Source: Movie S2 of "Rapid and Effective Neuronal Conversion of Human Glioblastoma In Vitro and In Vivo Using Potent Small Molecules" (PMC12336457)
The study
The authors treat human glioblastoma cells with a four-compound cocktail, YFSS (Y27632, Forskolin, SB431542, SP600125, aimed at ROCK, cAMP, TGF-β and JNK signalling), in neural differentiation medium, and test how it changes cell identity, growth and behaviour.

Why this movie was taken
It is a functional test of U87 cells after 7 days in YFSS. Living cells in culture were loaded with the calcium dye Fluo-4 AM (green, brighter when intracellular calcium rises) and imaged by fluorescence microscopy in Tyrode's solution. Potassium chloride (KCl) was used as the stimulus (25 mM in the methods, 10 mM in the figure legend); the moment of addition is not marked. Single panel. The methods give 90 s of recording, 200 ms exposures and 2 s between exposures, but no clock is printed and the frame count may not match this. Scale bar 100 µm.

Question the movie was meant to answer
Does the intracellular calcium signal of the treated cells change during the recording with KCl stimulation, and if so, in which cells and how?

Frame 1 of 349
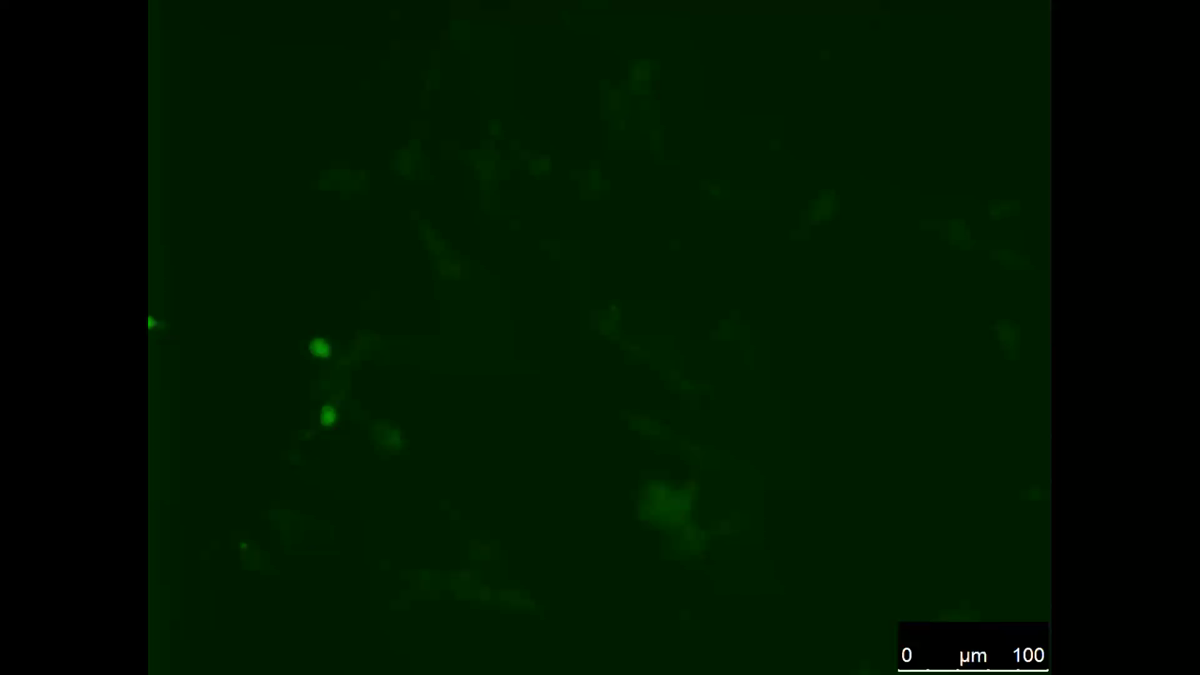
These U87 glioblastoma cells, after 7 days in YFSS, are probably near resting calcium: most give only faint Fluo-4 signal, as expected when pumps and stores hold cytosolic calcium near 100 nM. The faint cells are sparse, and several are drawn out into spindles with tapering ends, a shape compatible with a neuron-like change but not proof of one, since untreated glioma cells can also be elongated.

Two compact, rounded cells about 13 µm across are already much brighter, as is a small spot at the field's edge. They may hold high calcium because they are stressed or dying, but rounding also stacks more dye into the light path, and single-wavelength Fluo-4 cannot separate calcium from dye load or thickness. A broader, moderately bright patch may be a cell clump.

The experiment asks whether raised external potassium can depolarise these cells and lift their calcium. In neurons, depolarisation opens voltage-gated calcium channels and calcium enters within seconds; store release can amplify it. Glial and tumour cells can also respond, through channels or released transmitters such as ATP, so a rise would show excitability-like signalling rather than neuronal identity. The informative cells are the faint, spread ones, each judged against its own brightness here.

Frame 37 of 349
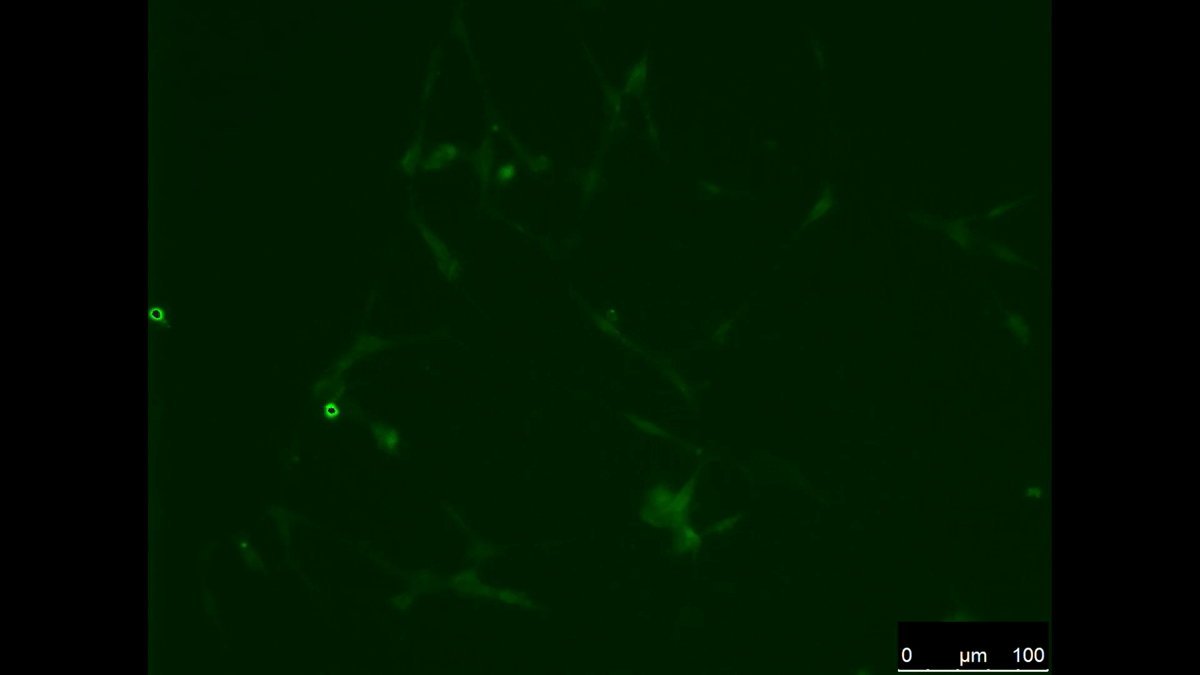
The attached cells raise their Fluo-4 signal almost together, after staying flat through frame 25. They step up by frame 31 and again by frame 37, the second step being at least as large as the first in most spindles. Spindles on both sides of the field rise together while the cell-free background stays dark, so a widespread calcium rise is likely. The two rounded cells brighten too, until their centres overflow the display. Near-synchrony fits a shared stimulus such as KCl depolarising every membrane and opening calcium channels, rather than a wave passing from cell to cell. Sharper focus could contribute, although the earliest pictures are also coarsely compressed, which hides thin processes.

Fluid addition probably occurred at this moment, because loose cells move with the first step. A lumpy body lying just left of the upper-left group is gone by frame 31, when a similar one, probably the same, sits between two of its spindles, some 65 µm away. By frame 37 one rounded bright cell has left and a bright compact cell has appeared among the upper spindles. Flow itself can trigger calcium entry through mechanosensitive channels, so the step is not yet specific to potassium.

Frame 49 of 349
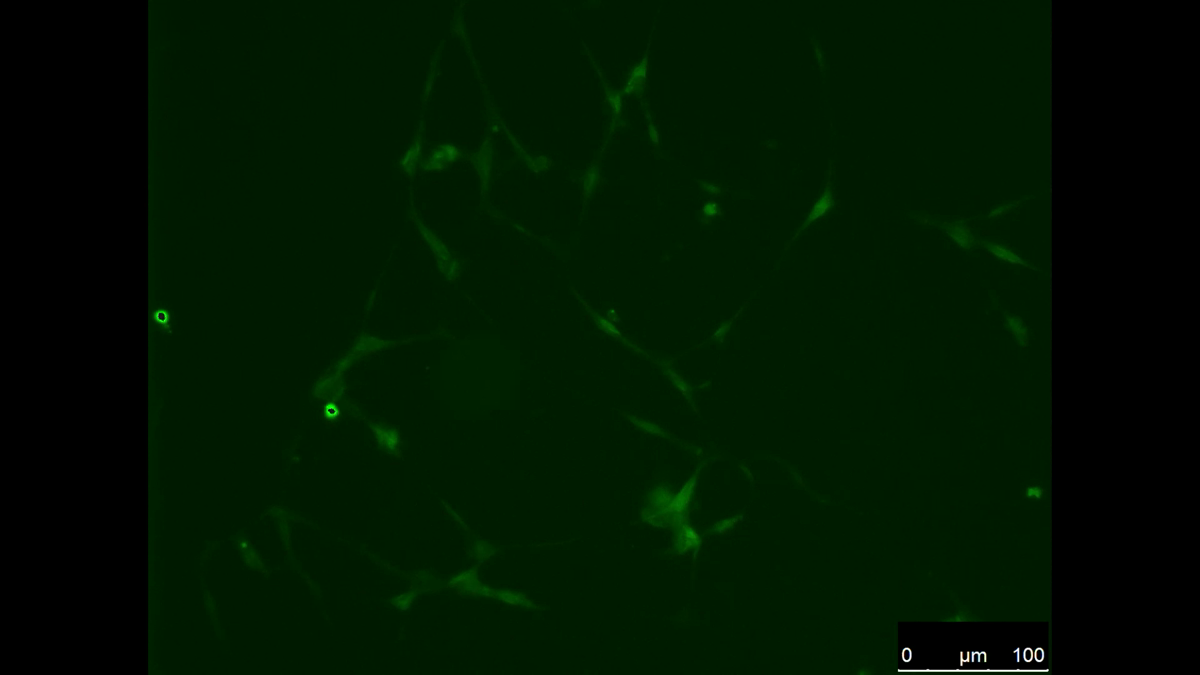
The attached cells keep raising their Fluo-4 signal, and the rise is now uneven. The right-hand spindle and those at the right edge nearly double since frame 37, and the upper-centre pair gains more than half. The clump gains about a third, and the club-shaped cell at upper left gains little. No spread cell that had risen clearly falls back. Continued calcium entry would fit KCl that stays in the bath and holds membranes depolarised, with cells differing in channel number, store release or calcium clearance. However, the strongest gains coincide with sharper somata and newly visible processes, so improving focus, perhaps across a tilted dish, could explain part of the pattern.

The compact bright cell among the upper spindles drifts about 140 µm away, roughly 85 µm and then 55 µm per picture, while its spread neighbours stay anchored. It is therefore detached, and the flow carrying it is slowing, as expected after a single addition of fluid. A new picture appears only every sixth frame, so calcium is sampled coarsely and the earlier "step" need not be truly abrupt entry.

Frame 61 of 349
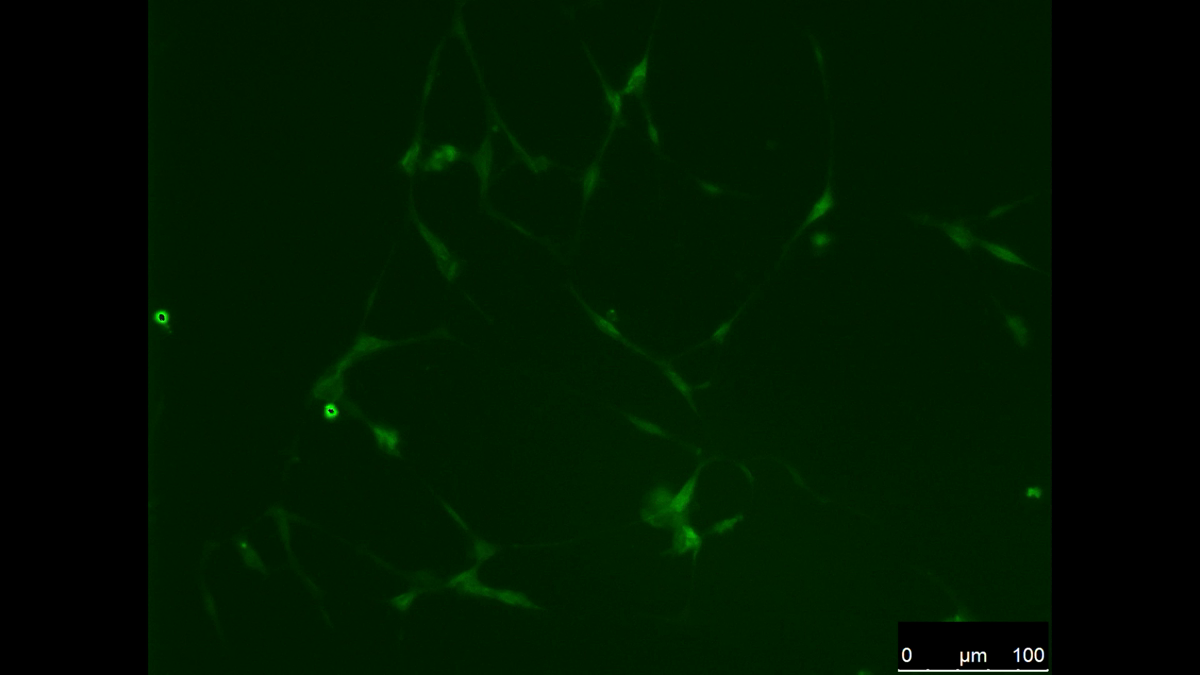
The attached cells are still raising their Fluo-4 signal: most somata brighten by a further fifth to a third since frame 49, and the clump and the teardrop-shaped cell beside the lower rounded one now gain as strongly as the spindles. None clearly falls back. The increments are shrinking, as expected when calcium entry is being caught up by pumping, exchange and buffering. Entry through slowly inactivating channels, such as L-type, or from stores is a guess; no channel is tested here.

Long extensions linking the upper and central spindles become clearer from about frame 55, with no front travelling along them. They may fill with the same signal as their somata, but improving focus would look similar. A faint haze near the clump at frame 61, probably out-of-focus material, adds a little to its brightness.

The detached cell drifts a further 75 µm or so, in two jumps, to beside the right-hand spindle, while growing dimmer and blurrier. It is probably leaving the focal plane, so its dimming should not be read as calcium recovery. The spindle it left behind stays anchored.

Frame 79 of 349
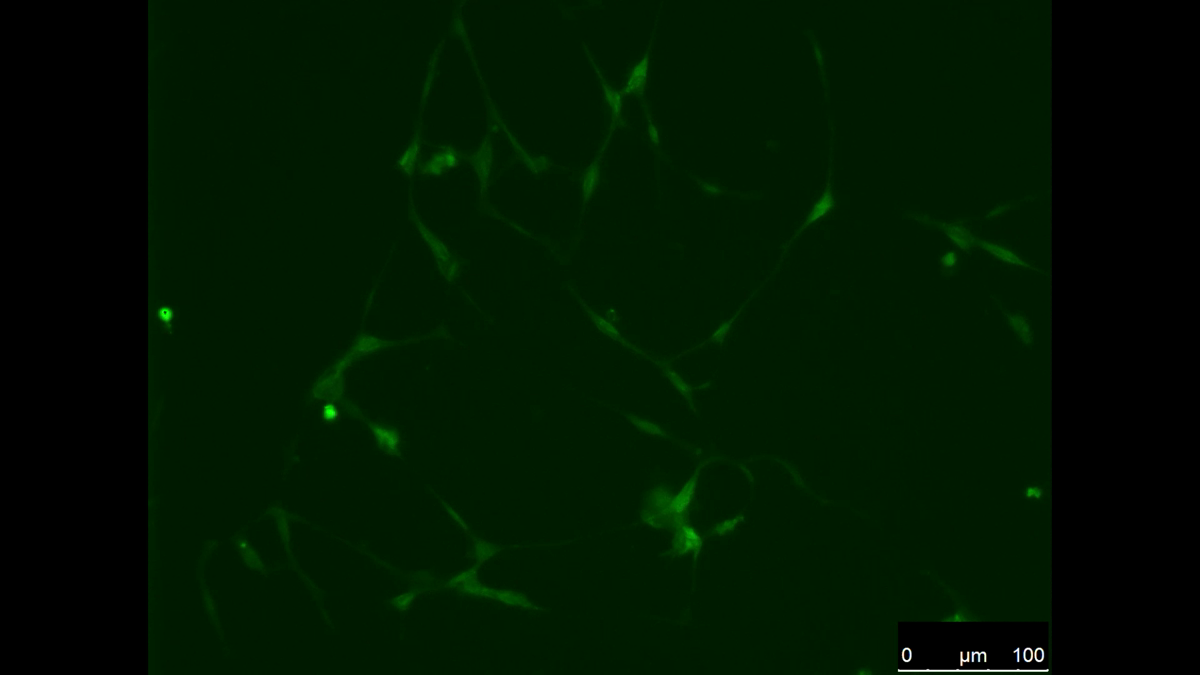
The attached cells reach a broad Fluo-4 peak: most somata change by no more than about a tenth after frame 61, while a few, such as the teardrop-shaped cell, still gain slightly. No cell oscillates. If the rise is calcium, entry and extrusion are briefly balanced, as expected near the crest of a response to depolarisation. Thin processes, including those beside the clump and the thread reaching it from the lower-left spindles, stand out clearly, partly because the earlier haze near the clump has cleared.

The two rounded cells lose or shrink their dark centres while staying very bright. This supports display overflow: their peak signal has probably dropped slightly, through refocusing, bleaching, dye leakage or a modest calcium fall, which cannot be separated here.

The detached cell moves about 85 µm in three jumps, leaving the right-hand spindle for the group near the right edge, and becomes compact and brighter again. That recovery fits a return toward focus, so its earlier dimming was probably optical. Its jumps are now only about a third as long as its first, so the flow is weakening.

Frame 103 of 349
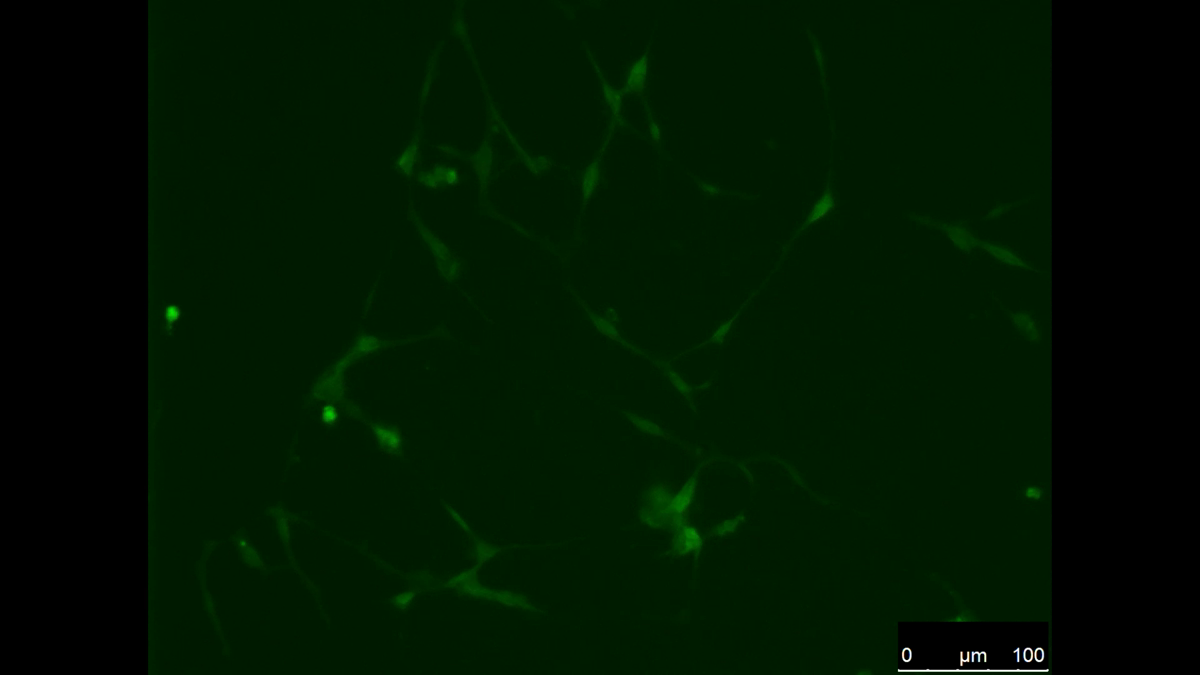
The attached cells begin to lose their Fluo-4 signal: by frame 103 a typical cell has given up about a quarter of its rise. The loss is staggered. The spindles at the right edge and the club-shaped cell at upper left lose nearly half, whereas the small cell on the central chain and the left spindle pair lose little. Calcium extrusion now probably outpaces entry, as would happen if channels inactivate or the added potassium dilutes. Simple bleaching explains this poorly, because the same repeated exposures left the signal flat before the rise. Fine processes also soften, so a focus change probably contributes.

The left rounded cell loses its dark centre by frame 87, as expected if its peak signal drops below display overflow; it also shifts about 5 µm. Between the upper-left spindles, the lumpy bright cell turns and slides about 11 µm, uncovering a neighbour's short process, so it too is weakly attached. The detached cell drifts past the right-hand group and is gone by frame 103, probably carried out of view. Fluid therefore still moves while the spindles stay anchored.

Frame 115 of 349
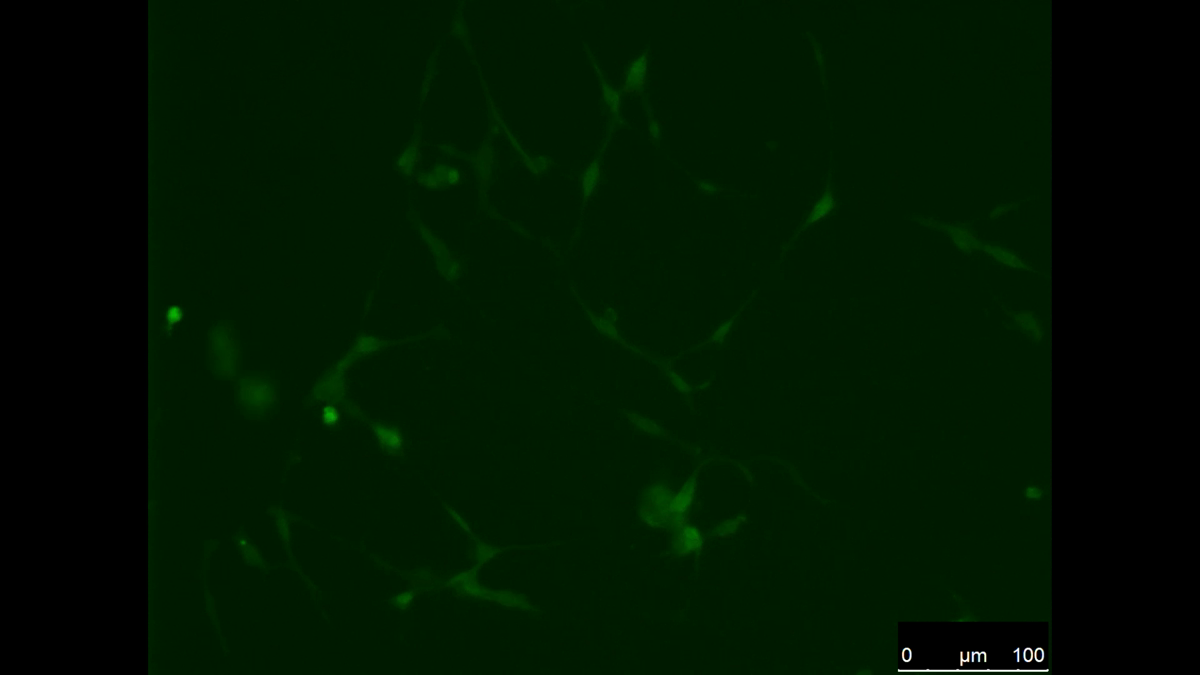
The attached cells' Fluo-4 signal is now falling quickly: a typical cell holds only about half of its rise, down from nearly three quarters at frame 103. The fall is shared by spindles and clump alike, with no oscillation or second rise. Pumps and exchangers are probably clearing calcium faster than it enters. Thin processes soften too, including the curved one beyond the clump and the thread from the lower-left spindles, so focus drift may exaggerate the loss. Yet blurring mostly spreads light, and the summed light from the clump and spindles also drops.

Two broad, diffuse bodies drift in from the left. One shows at the edge by frame 109, stays there through 113, then appears about 70 µm further in at 115 with a second beside it. They are probably detached cells or small clumps floating above the focal plane, so their faint glow says nothing about their calcium. Their travel toward the right matches the earlier loose cell's drift, so fluid still moves. The spindles they approach stay anchored and do not brighten, so this flow evokes no visible calcium response.

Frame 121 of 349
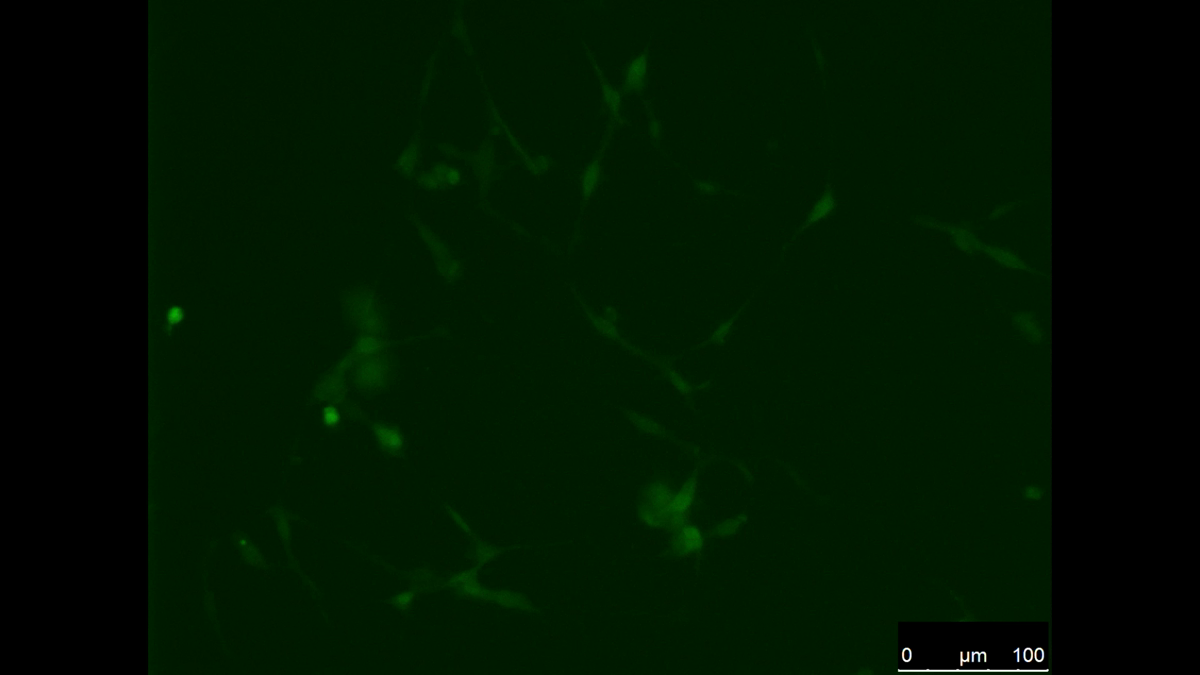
The attached cells keep losing Fluo-4 signal quickly: in this single new picture a typical cell drops from about half of its rise to about two fifths, with no oscillation or second rise. Continued calcium clearance fits a fall shared by thin spindles and the tall clump. Flat processes disappear first: the right-hand spindle's lower extension shortens from view and the curved process beyond the clump nearly vanishes. A focus change could therefore add to the loss, but dim, thin structures would also drop below visibility first if calcium simply falls.

The two floating bodies, still in place at frame 116, are carried about 80 and 100 µm rightward by frame 121. They keep a similar spacing while turning relative to each other, which suggests a loosely joined clump, or two cells at different heights in sheared fluid. They now overlie the left spindle pair, adding out-of-focus light there, so any local brightening is not that pair's calcium. Neighbouring anchored cells show no response.

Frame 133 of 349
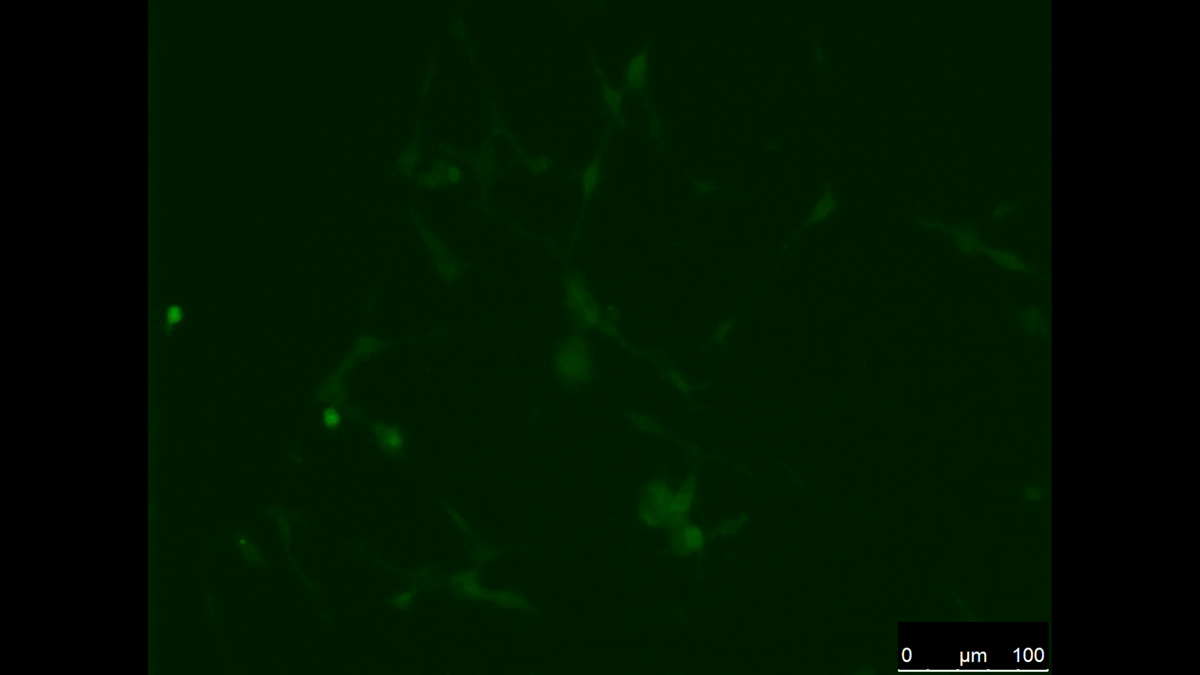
The attached cells keep losing Fluo-4 signal steeply: a typical cell now holds about a fifth of its rise, half of what it held at frame 121, with no oscillation or second rise. Falling calcium as pumps and exchangers outpace entry is the simplest biological reading. The loss is strongest in thin, flat cells, such as the small spindle right of the central chain, and their edges soften, while the rounded part of the clump stays comparatively bright. The rounded cells also look broader, so part of the change is probably defocus. But their summed light falls as well, which spreading alone would not produce.

The two floating bodies advance about 130–140 µm rightward in two jumps. Their spacing stays near 43 µm while the lead swaps between them, which favours a loosely joined, tumbling pair over two cells at different heights in sheared fluid. Their departure uncovers the left spindles without any lasting rise, confirming that the extra glow there was overlap. The pair now partly covers the upper central spindle, so brightening there is not evidence of calcium entry.

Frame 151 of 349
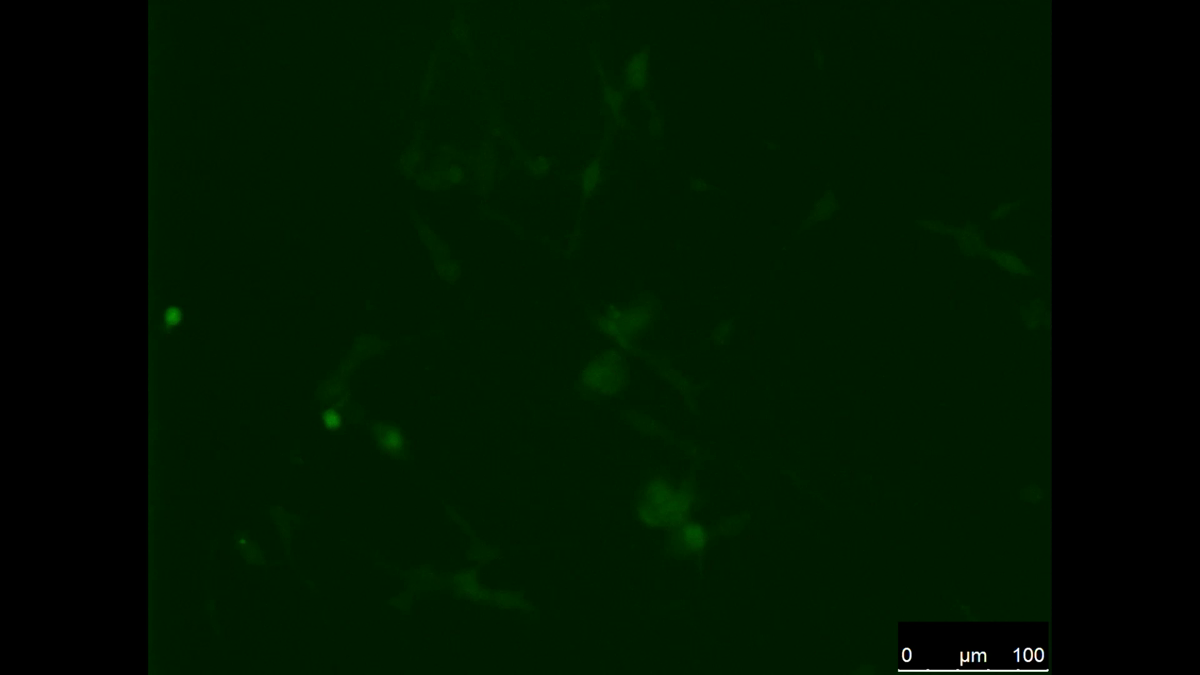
The attached cells complete most of their Fluo-4 fall: a typical cell now keeps only about a tenth of its rise, and the rate of loss is slackening. The right-hand spindle drops by half, whereas the teardrop-shaped cell has stopped falling well above its starting brightness and the clump nears its own starting level. If added potassium is still high, channels have probably inactivated; in cultured neurons 10 mM potassium or more can keep calcium chronically raised (PMC7711227), so a rapid return is not what sustained depolarisation always gives. Dilution of the KCl by mixing would also fit. Spindle edges remain soft, so defocus contributes.

The small upper-centre cell has slid about 8 µm toward the upper-centre pair, and its two thin processes are no longer visible, which suggests retraction.

The floating pair moves only about 20–40 µm, mostly before frame 139, then nearly stops, so flow around it has probably weakened or it has settled against the cells below. By frame 151 a faint haze blurs the upper-left group, perhaps out-of-focus material drifting overhead; it should not be read as calcium entry.

